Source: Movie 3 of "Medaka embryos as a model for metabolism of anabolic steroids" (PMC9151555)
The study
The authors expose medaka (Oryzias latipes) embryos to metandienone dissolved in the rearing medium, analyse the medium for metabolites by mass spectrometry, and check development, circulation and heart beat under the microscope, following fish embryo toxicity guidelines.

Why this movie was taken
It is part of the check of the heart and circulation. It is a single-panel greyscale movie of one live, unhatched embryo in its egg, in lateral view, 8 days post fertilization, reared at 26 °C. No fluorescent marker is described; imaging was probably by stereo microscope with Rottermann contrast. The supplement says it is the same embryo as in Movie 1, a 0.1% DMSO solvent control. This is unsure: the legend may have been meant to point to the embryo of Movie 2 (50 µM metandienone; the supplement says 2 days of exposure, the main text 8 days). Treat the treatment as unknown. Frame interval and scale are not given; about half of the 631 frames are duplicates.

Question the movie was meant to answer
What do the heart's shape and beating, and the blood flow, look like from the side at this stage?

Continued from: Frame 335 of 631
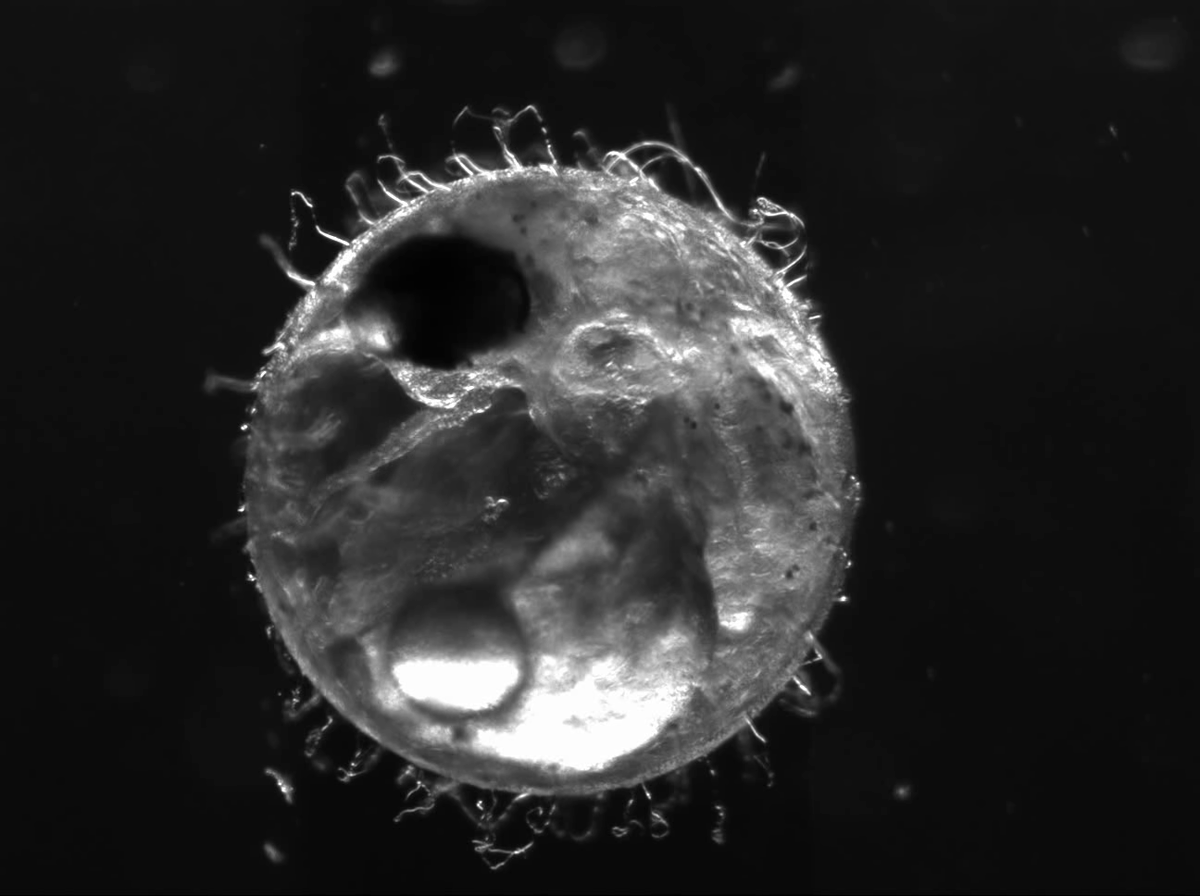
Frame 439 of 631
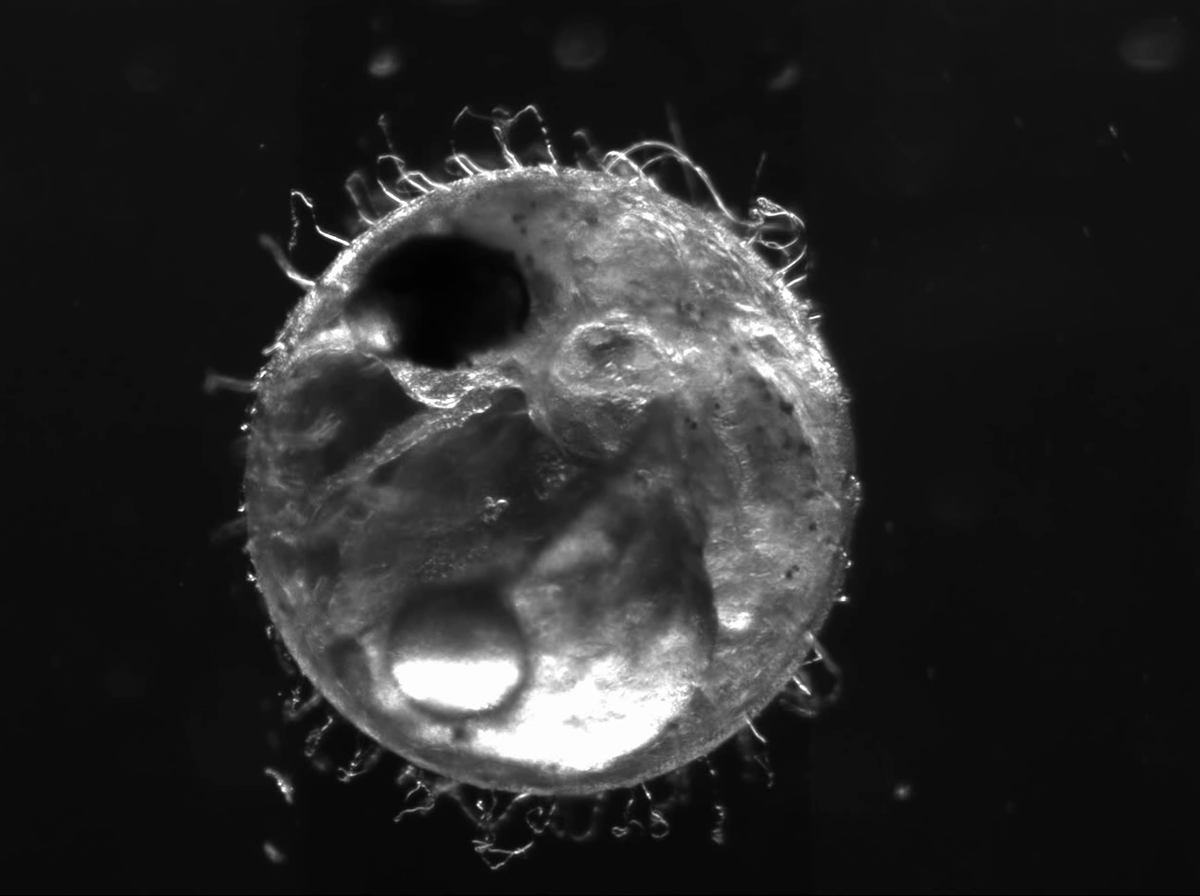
The heart repeats its beat, again from the yolk end: the tube stands compact and beaded through the middle of the cycle, then straightens, and a swelling moves along it toward the head. By the end its middle part is close to the tissue below the eye. Contraction of a venous segment filling the next segment would explain this order, and the tube itself seems to contain both.

The fold beneath the ear opens during this same beat, its rounded, speckled margin standing out toward the yolk late in the cycle. The coincidence could be mistaken for a ventricle filling from the tube. But the fold has just been closed for about eight beats, and when it opened near frame 110 it stayed open through most of a beat, so it is not driven by the heart. A gill-cover or throat movement remains the best explanation.

The cycle still takes roughly 21 frames, and the space around the heart has not visibly changed. No blood cell is seen moving along the tube.

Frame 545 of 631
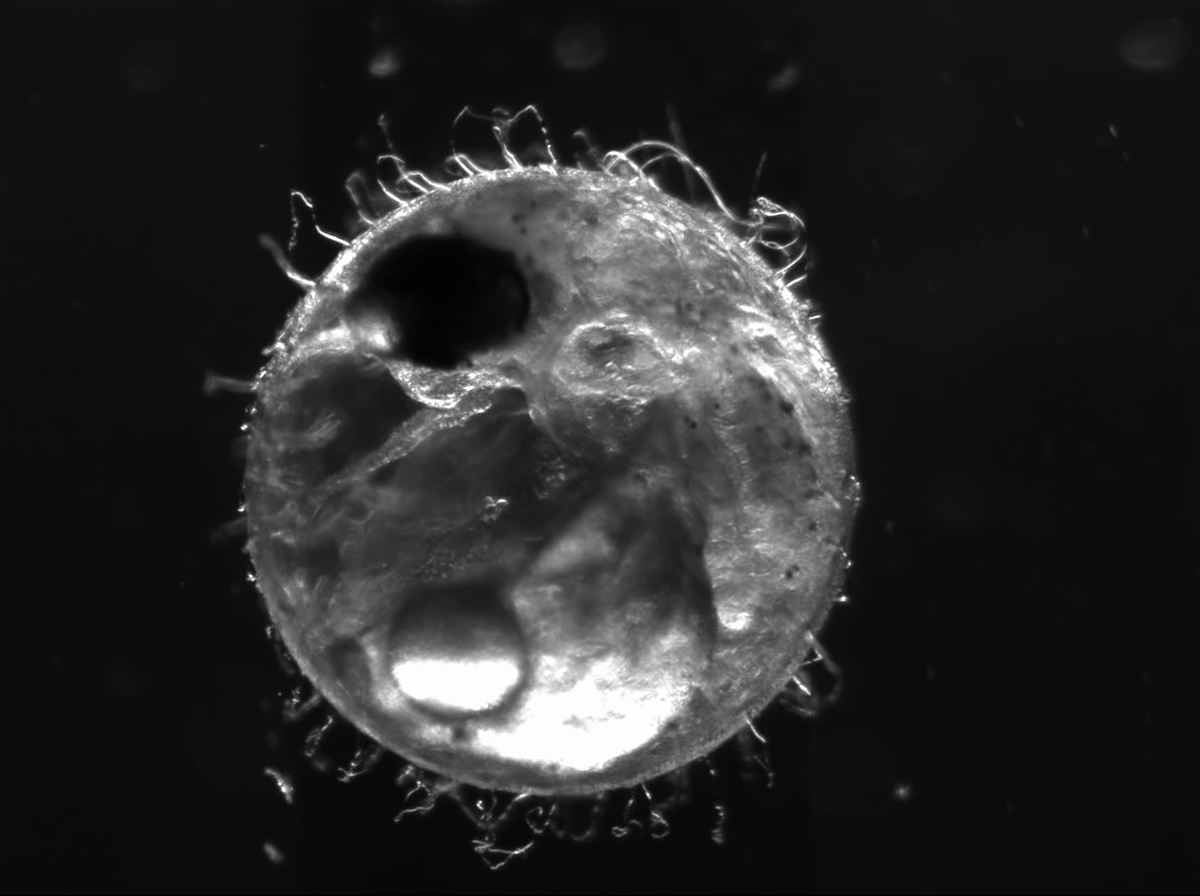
The heart is still beating in the same pattern late in the movie, and the current frame catches the swelling close to the head end of the tube. The tube is compact and beaded through the middle of the cycle, then straightens from the yolk end over a few frames. By the end its head-side segment has swollen and presses against the tissue below the eye, while the part nearer the yolk has already narrowed behind it. This is what a head-side chamber, probably the ventricle, would look like just after being filled, though stretching or rotation of the tube could add to it.

The fold beneath the ear, open in the previous frame, is closed again and does not open with this beat. The bursts of movement behind the ear continue at their own pace, so the embryo's muscles are active apart from the heart.

The cycle still closes in about 21 frames, and the space around the heart has not visibly changed, so wall motion is sustained. No blood cell can be followed, so output remains unmeasured.

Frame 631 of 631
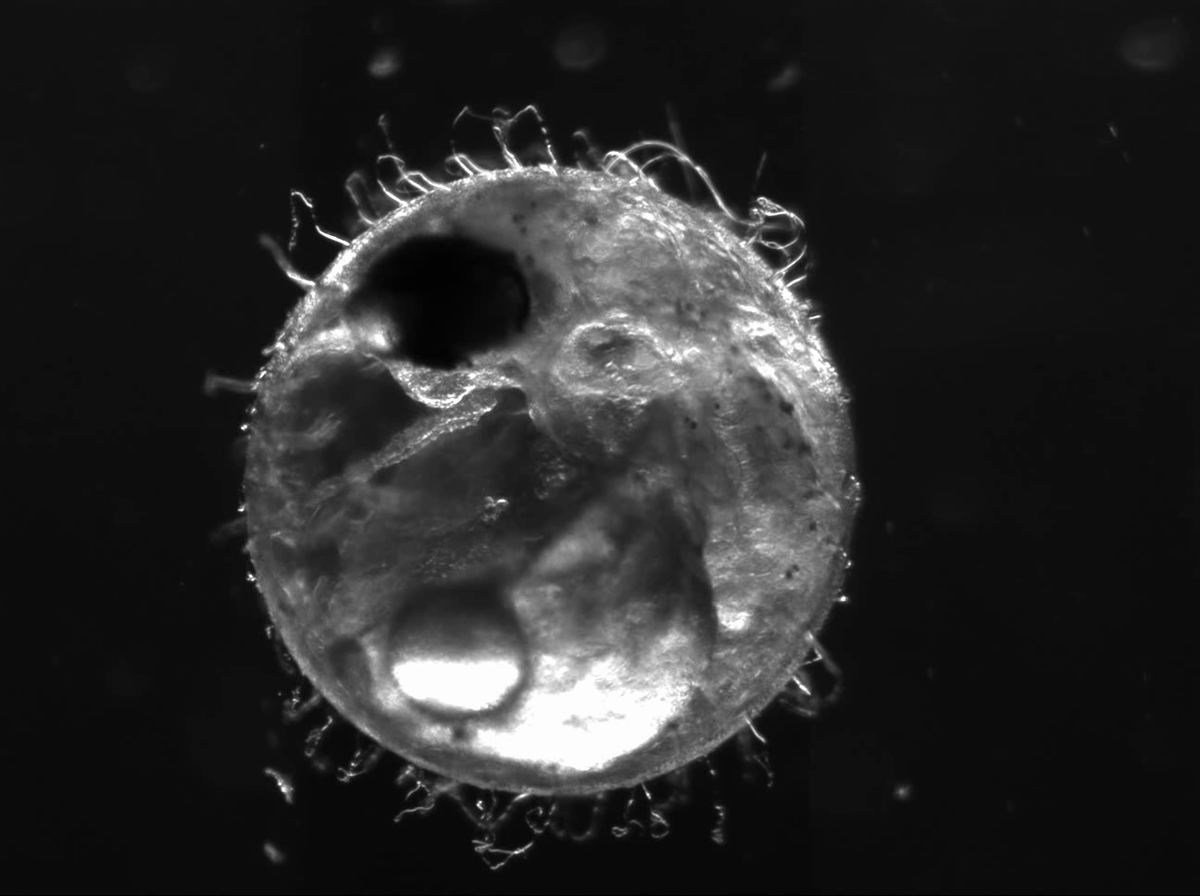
The heart finishes the movie still beating in its established pattern, with the tube almost back in its resting shape. In this last cycle it stays compact and beaded for about half the beat, straightens from the yolk end, swells toward the tissue below the eye, then pulls clear again. It was pressed up to that tissue in the previous frame, so the difference is one of beat phase. The return probably follows emptying of the head-side segment, though elastic recoil could do the same.

The fold beneath the ear lifts only slightly in this cycle and is closed at the end, again without matching the beat.

The cycle still takes about 21 frames, and the space around the heart, wide from the start, has not changed. The movie therefore supports sustained, regular contraction of a straight, stretched heart tube, with each beat running from yolk to head. No flow of blood cells has been detected. The tube shape is not that of a normal looped heart near hatching, but the movie alone cannot identify the treatment or give beats per minute.

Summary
The embryo's heart is a straight, thin tube, stretched from beneath the head to the yolk margin across a wide clear space. Its beating part spans about 40% of the egg's diameter. It beats about 30 times in 631 frames, one beat per 20.7 ± 0.9 frames, without drift. No interval is given, so real times are unknown.

Each beat starts at the yolk end and reaches the head end two to three frames later. The tube rests, compact and beaded, for about half the cycle (frames 15, 631). The yolk-side segment then moves (frame 19), and a bulge passes along the tube toward the head (frames 21–25, 439, 545) before it recoils. Contraction of an atrial segment filling a ventricular one would explain this, but the chambers are unlabelled.

Two other movements are not cardiac. The fold beneath the ear, probably the gill cover, opens irregularly (frames 1, 105–119, 435–439) and stays shut for about eight beats before frame 431. Tissue behind the ear, probably the pectoral fin, moves in bursts about every 27 frames, out of step with the heart.

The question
The movie answers partly. The heart's shape is tubular, with a waist between a thick head-side and a slim yolk-side segment (frame 15) and no visible loop. The frontal DMSO embryo of Movie 1 has a compact heart instead, while the authors describe a tube-like heart in the metandienone embryo of Movie 2. The beat is regular and runs from the venous to the arterial side.

Blood flow is not detected. Blood cells shimmer plainly in the trunk vessels and yolk veins of Movie 1; here the visible trunk and yolk show no such signal, as in Movie 2. Slow or hidden flow is not excluded. The shape and the missing flow signal make this embryo resemble Movie 2 more than Movie 1, so the legend may point to the wrong movie, but resemblance does not prove treatment.

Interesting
First, the heart beats regularly yet no blood is seen moving. A stretched tube may lack working valves or have too small a stroke, or few blood cells may reach it. The lack of signal is moderately secure, the cause a guess. Labelled red cells and high-speed imaging would test it.

Second, the tube crosses a wide clear space. In medaka exposed to mercury compounds, severe pericardial edema produced a similar tube heart (PMC5012308). Edema may stretch the heart here too, or the heart may have failed to loop first; the space could also be partly transparent yolk. Imaging the pericardial wall from before looping would decide.

Third, gill cover and fin probably move on their own while eye and ear stay fixed. Head and fin muscles would then be active despite the poor circulation, perhaps because oxygen still reaches the small embryo by diffusion. The independence from the heartbeat is well supported; the structures' names are less certain. Oxygen measurements and longer recordings in embryos of known treatment would test this.

